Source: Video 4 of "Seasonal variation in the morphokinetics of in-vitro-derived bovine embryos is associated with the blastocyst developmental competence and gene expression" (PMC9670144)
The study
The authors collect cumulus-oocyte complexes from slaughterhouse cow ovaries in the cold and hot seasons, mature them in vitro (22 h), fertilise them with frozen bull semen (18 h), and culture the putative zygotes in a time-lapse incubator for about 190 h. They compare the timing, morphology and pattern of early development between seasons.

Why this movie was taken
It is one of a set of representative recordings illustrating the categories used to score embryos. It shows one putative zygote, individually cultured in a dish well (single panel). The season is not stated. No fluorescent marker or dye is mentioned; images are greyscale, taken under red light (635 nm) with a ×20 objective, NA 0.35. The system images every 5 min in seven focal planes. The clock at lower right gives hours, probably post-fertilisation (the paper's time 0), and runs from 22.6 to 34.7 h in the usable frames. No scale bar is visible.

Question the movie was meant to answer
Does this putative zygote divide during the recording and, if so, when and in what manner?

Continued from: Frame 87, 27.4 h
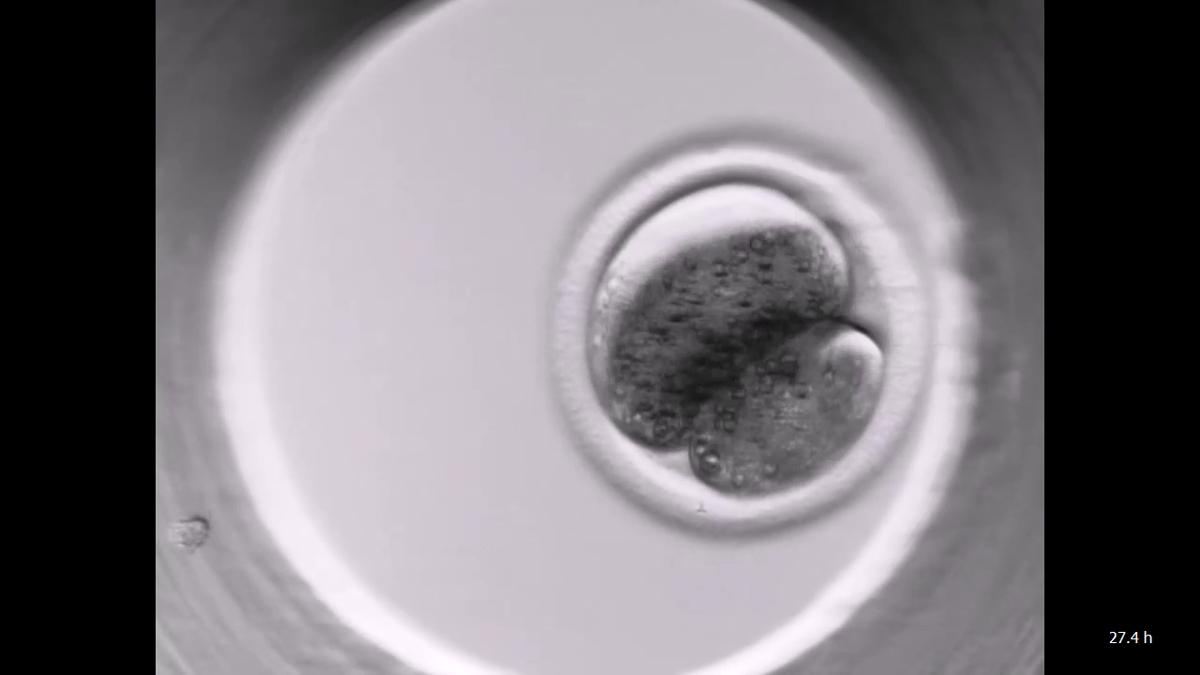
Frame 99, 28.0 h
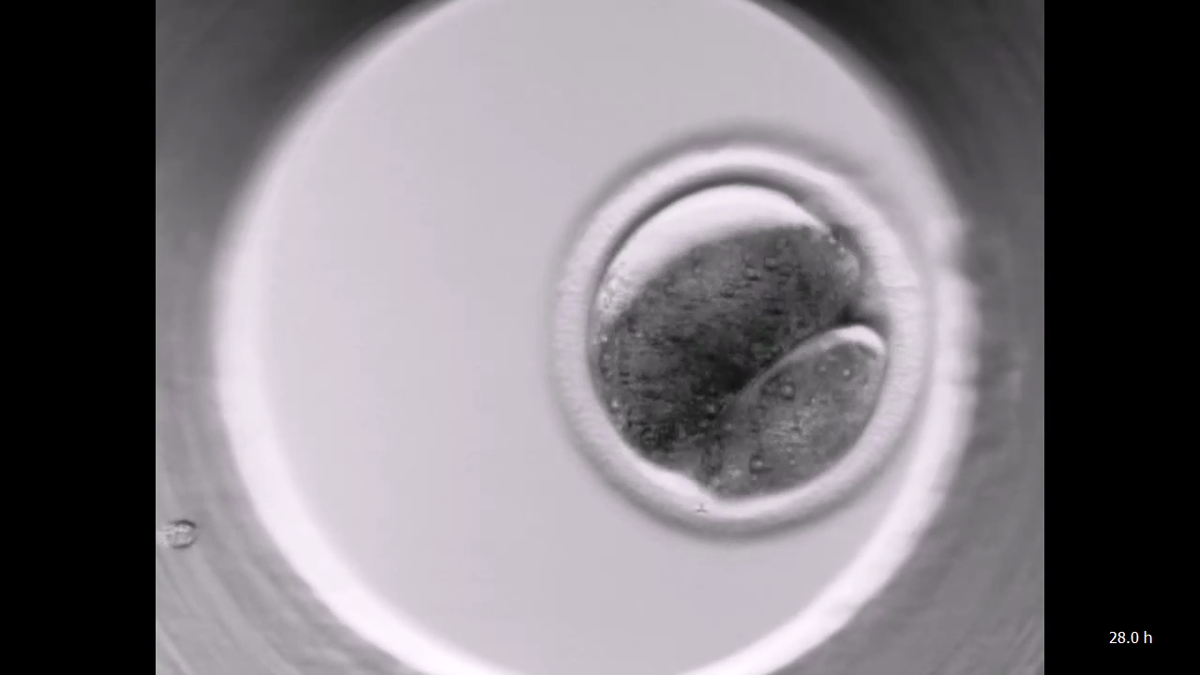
The zygote has probably completed first cleavage into two unequal blastomeres, which now relax and flatten against each other. By 27.7 h the dark band gives way to a smooth boundary running from the first cleft most of the way to the second. It sharpens and persists to 28.0 h, as expected of apposed membranes. Near the second cleft it stays indistinct, so a residual cytoplasmic bridge cannot be excluded.

The second cleft shallows most quickly by 27.6 h, while the larger daughter's shoulders spread outward. Falling cortical tension after cytokinesis probably lets the cells widen their contact, perhaps helped by cadherin adhesion. The continuous boundary argues against furrow regression.

Granules reoccupy the larger daughter's shoulder at the first cleft, and the smaller daughter's clear cap thins to a rim along the contact. The larger daughter's crescent persists, so organelle redistribution remains uneven. No fragments or nuclei are clearly visible, so chromosome segregation remains unproven.

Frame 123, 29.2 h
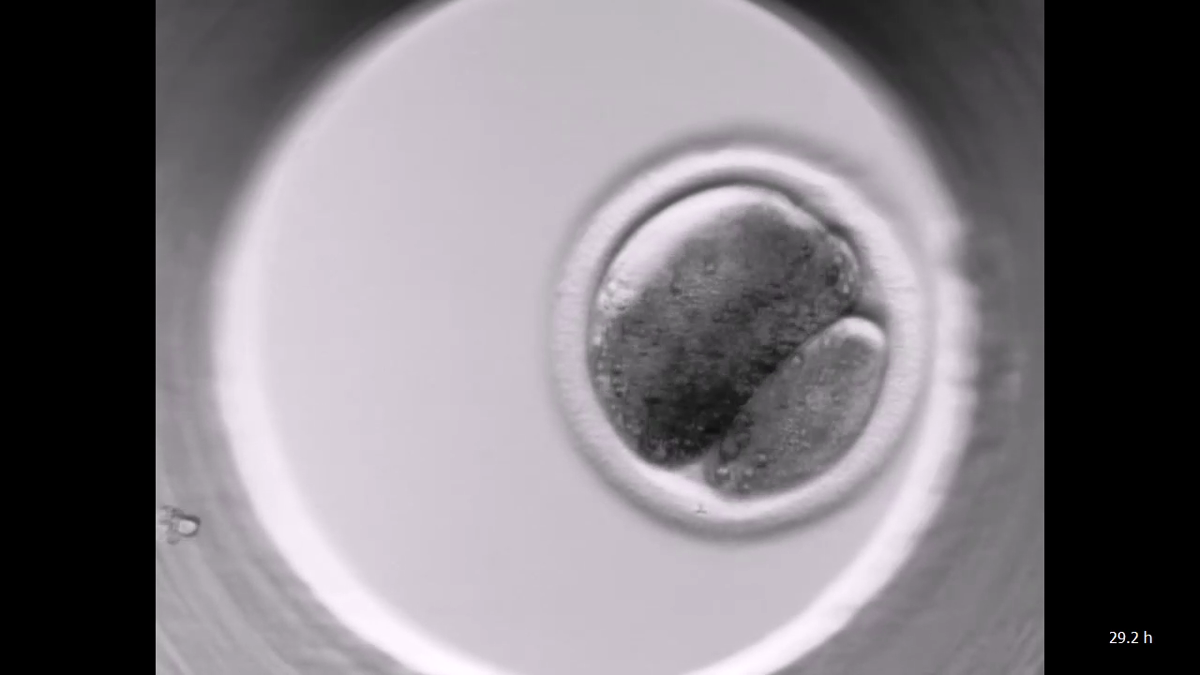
The embryo now holds a stable two-cell state, and the separation of its unequal blastomeres is better supported. Their boundary extends into the region near the second cleft by about 28.6 h and can be followed almost from cleft to cleft by 29.2 h. Dark cytoplasm collects in the larger daughter along this contact and stops abruptly there, as expected if membranes prevent mixing, although overlap in depth could add to the contrast. A narrow residual bridge could still escape detection.

The contact straightens, probably as adhesion and cortical tension approach balance. At the second cleft, however, the shallow step becomes a small, sharp wedge of perivitelline space as both cell corners round, so relaxation there did not simply continue.

The larger daughter's clear crescent shrinks as granules enter it, mainly from the end nearer the first cleft, while the smaller daughter's clear rim retreats to a small cap beside that cleft. Cytoplasmic redistribution therefore outlasts furrowing. Nuclei remain undetectable, so chromosome segregation is still unproven.

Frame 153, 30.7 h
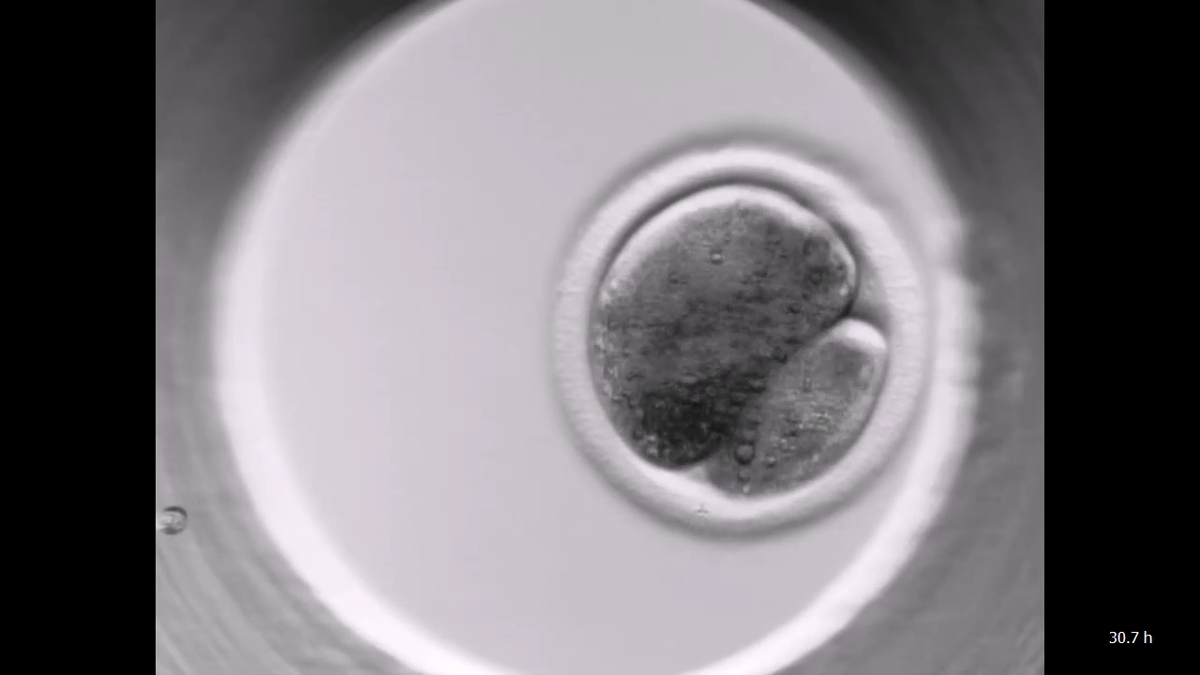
The embryo stays at two unequal cells through 30.7 h, and neither blastomere starts another furrow. Both clefts persist, so the division is not visibly regressing. The contact remains clear near the first cleft but becomes harder to trace toward the second. There, the dark cytoplasm that sharpened this boundary withdraws into a compact mass in the larger daughter, while droplets gather beside the contact. The blurring probably reflects this organelle movement or a sloping contact, not loss of membrane, although one view cannot exclude a local bridge.

In the larger daughter, granules steadily fill the clear crescent, leaving a thin rim, and the shoulder at the first cleft becomes smoother and rounder. The smaller daughter instead keeps its clear cap, which broadens slightly after about 29.9 h. Each cell therefore seems to redistribute its contents independently, probably through cortical flow and microtubule transport in early interphase. Faint pale patches within both cells are too indistinct to identify as nuclei, so chromosome segregation remains unproven.

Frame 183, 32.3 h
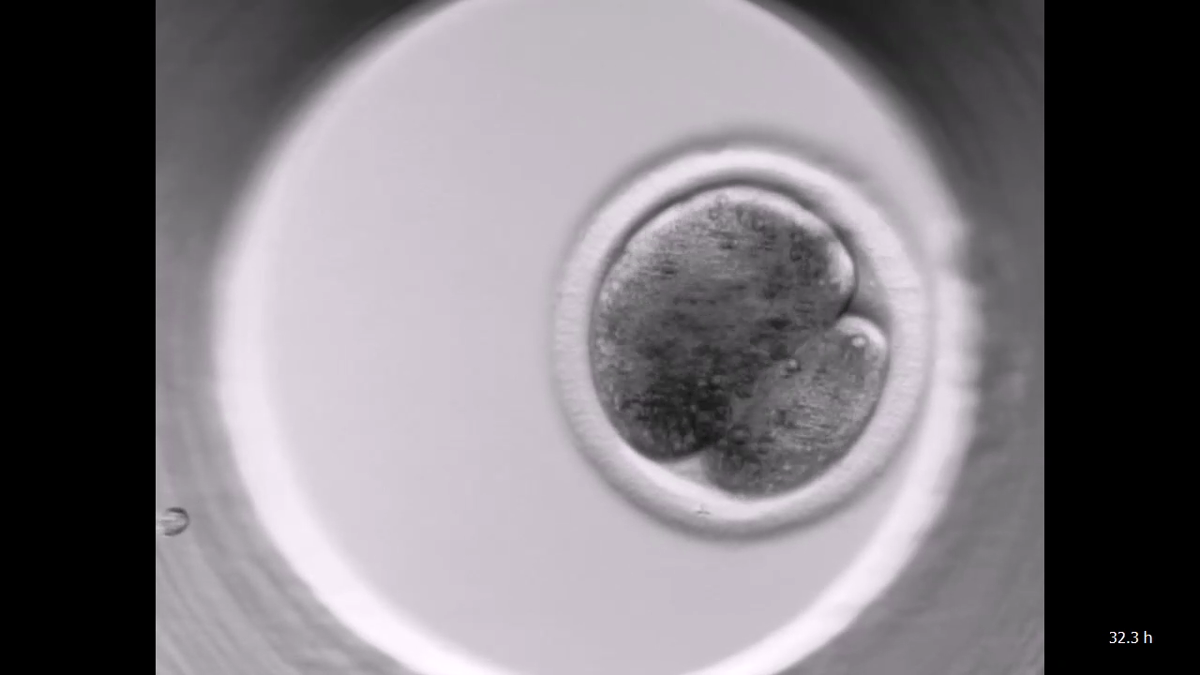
The embryo remains at two unequal cells through 32.3 h, with both clefts open and no new furrow, about six hours after cleavage began. This persistence fits a completed but asymmetric first division without proving it: in the study's companion recording of a reverse cleavage, the clefts lasted about ten hours before the two cells became one. The larger daughter's corner at the second cleft rounds up, mostly by about 31.4 h, and the wedge of perivitelline space there deepens slightly. Local cortical tension probably still competes with adhesion along the contact, whose middle is again hard to trace by 32.3 h.

The clear cortex changes places. In the larger daughter, a new cap forms on the shoulder at the first cleft from about 31.0 h, while granules invade what remained of its old crescent. The smaller daughter's cap holds until about 31.7 h, then shrinks as granules and a refractile droplet or vesicle enter it. Organelle-free cortex is therefore still transient in both cells, probably because cortical flow and microtubule transport keep moving lipid. Pale or ring-like patches in the smaller cell do not persist clearly enough to be called a nucleus.

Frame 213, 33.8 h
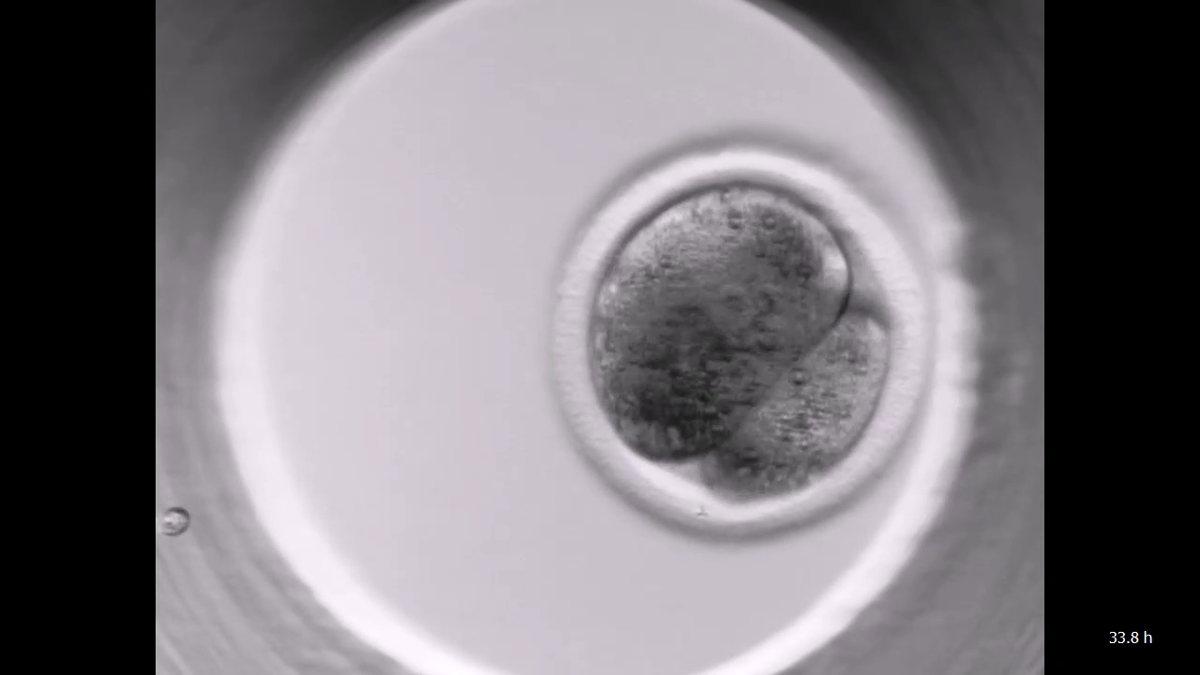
The embryo holds at two unequal blastomeres through 33.8 h, and the membranes between them become easier to trace. By about 33.0 h the contact reappears as a fine line running from the first cleft into the middle, where I had lost it at 32.3 h, and it then remains nearly straight. That loss therefore probably reflected organelles or focus, not an opening between cells.

Cytoplasm keeps moving independently on each side. In the smaller daughter, granules fill most of the remaining clear cap, mainly after 33.3 h, and the rounded corner beneath it becomes more angular, perhaps as local cortical tension changes. The larger daughter keeps a compact clear patch on its neighbouring shoulder, while its dark mass near the second cleft loosens and spreads inward. Cortical flow and microtubule transport could drive this, although changing focus alters individual droplets.

Neither cell furrows again. A smoother grey area within the larger daughter at 33.8 h lacks a clear nuclear border, so chromosome segregation remains unproven.

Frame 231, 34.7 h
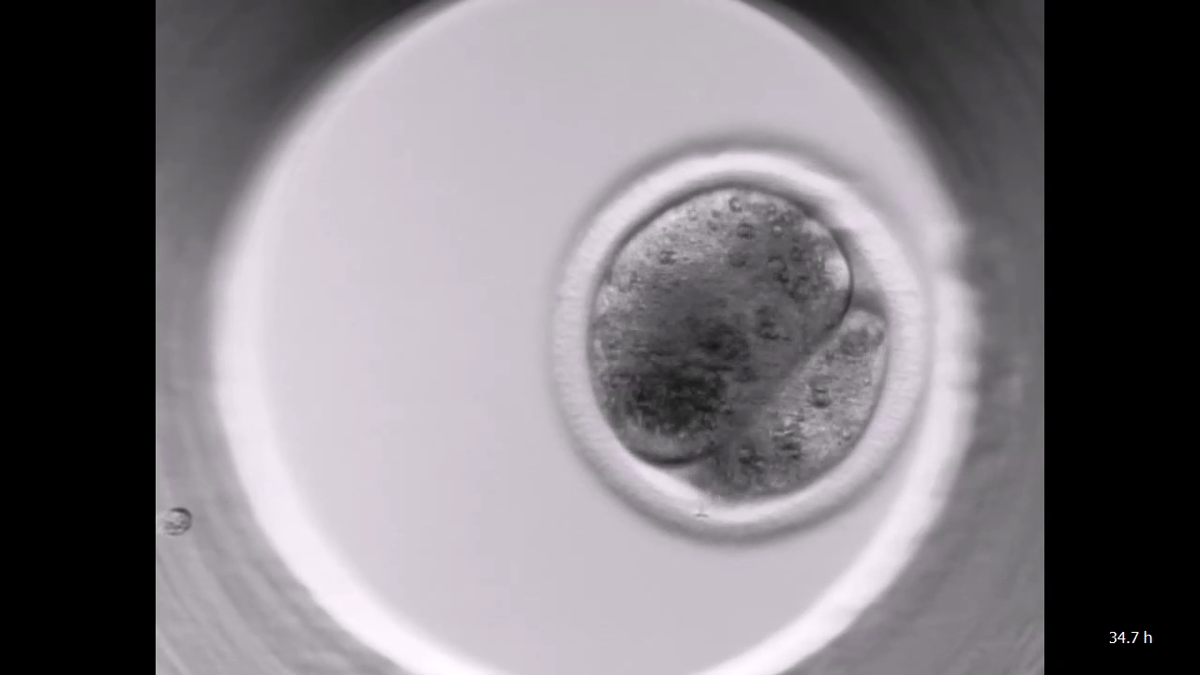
The embryo ends the usable recording as two unequal blastomeres, with no second furrow by 34.7 h, nearly nine hours after cleavage began. At 33.9–34.0 h their contact can be traced almost from cleft to cleft, the strongest support yet for separation. It then blurs toward the second cleft and partly sharpens again, so these losses probably reflect organelles or focus rather than membrane breakdown. The absent second furrow does not show arrest, since second cleavage averaged about 39–40 h in another bovine study (PMC10036495).

Inside both cells, larger droplets or vesicles become more distinct as the cytoplasm around them looks less granular. In the smaller daughter, a group collects at the corner by the first cleft after about 34.2 h, and this corner rounds again. In the larger daughter, dark cytoplasm regathers near the second cleft, leaving a paler rim. Microtubule transport or droplet clustering could drive this, although focus probably contributes.

The movie therefore supports one first cleavage, begun near 26 h and probably completed by about 28 h, into two unequal cells without obvious fragmentation. A later fusion of the two cells lies beyond these frames. Nuclei remain unresolved, so neither fertilisation nor normal chromosome segregation is shown.

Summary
A zygote divides when its spindle separates the chromosomes and an actomyosin ring then pinches the cell in two. Lipid darkens this bovine ooplasm, so only the cortex, organelles and furrow can be followed. From 22.6 to 25.4 h the putative zygote stayed one cell. An early surface dip smoothed out, and granular cytoplasm refilled a clear cortical cap by about 23.6 h.

The cortex drew away from the zona by 25.6 h, then notched near the probable polar body by 26.0 h. A second indentation opened opposite at 26.3–26.4 h, probably the lagging side of the same ring. By 27.1 h dark cytoplasm linked the two clefts, and from 27.7 h a smooth boundary ran most of the way between them. The blastomeres then flattened against each other as cortical tension probably fell. They remained two unequal cells to 34.7 h, with no further furrow, while their cytoplasm kept rearranging.

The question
Yes, this putative zygote divides once. Furrowing starts near 26.0 h on the displayed clock, is two-sided by 26.5 h, and probably finishes by about 28 h. The manner is one division into two visibly unequal blastomeres, with one-sided onset and no obvious fragmentation, as the authors' caption of unequal cleavage says. The smaller cell covers roughly 30% of the total visible cell area. The movie answers whether and when it divides clearly, and the manner partly. The 22.6 h frame shows one cell, 26.0 h the notch, 27.1 h both clefts, 29.2 h the boundary, and 34.7 h two persisting cells. One view cannot measure volumes or exclude a thin bridge, and unseen nuclei leave fertilisation and chromosome segregation unproven. Later events lie outside the usable frames, including second cleavage or a fusion like that in the companion reverse-cleavage recording, where the clefts lasted about ten hours.

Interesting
First, the daughters look unequal, and by 26.5 h a line joining the two clefts already misses the cell centre by about a fifth of its radius. An off-centre spindle could cause this and leave the smaller cell with less cytoplasm. This may matter: in a related bovine study, no unequally cleaved embryo became a blastocyst (PMC9604948). I am confident of the unequal outlines, but less so of the volumes. Three-dimensional imaging with labelled tubulin and DNA would test both.

Second, the furrow begins on one side, near the probable polar body, 0.3–0.4 h before the opposite side indents. In the companion recordings I compared, one scored normal and one reverse-cleaving, both sides indent within about 0.2 h, but single embryos cannot tie the delay to unequal division. Actomyosin may be activated unevenly, perhaps by a spindle nearer that cortex. The delay is fairly clear, but its cause is a guess. Live imaging of active RhoA and myosin II alongside the spindle would test this.

Third, clear cortex forms, fills and reappears elsewhere, before and after division. Similar caps flank the cleft in those two companion embryos, so they are not special to unequal cleavage. Cortical flow or microtubule transport may move lipid and mitochondria, and the daughters could inherit unequal shares. I am fairly sure material redistributes, although focus contributes. Labelled lipid droplets and mitochondria, with brief actin or microtubule inhibition, would separate these causes.

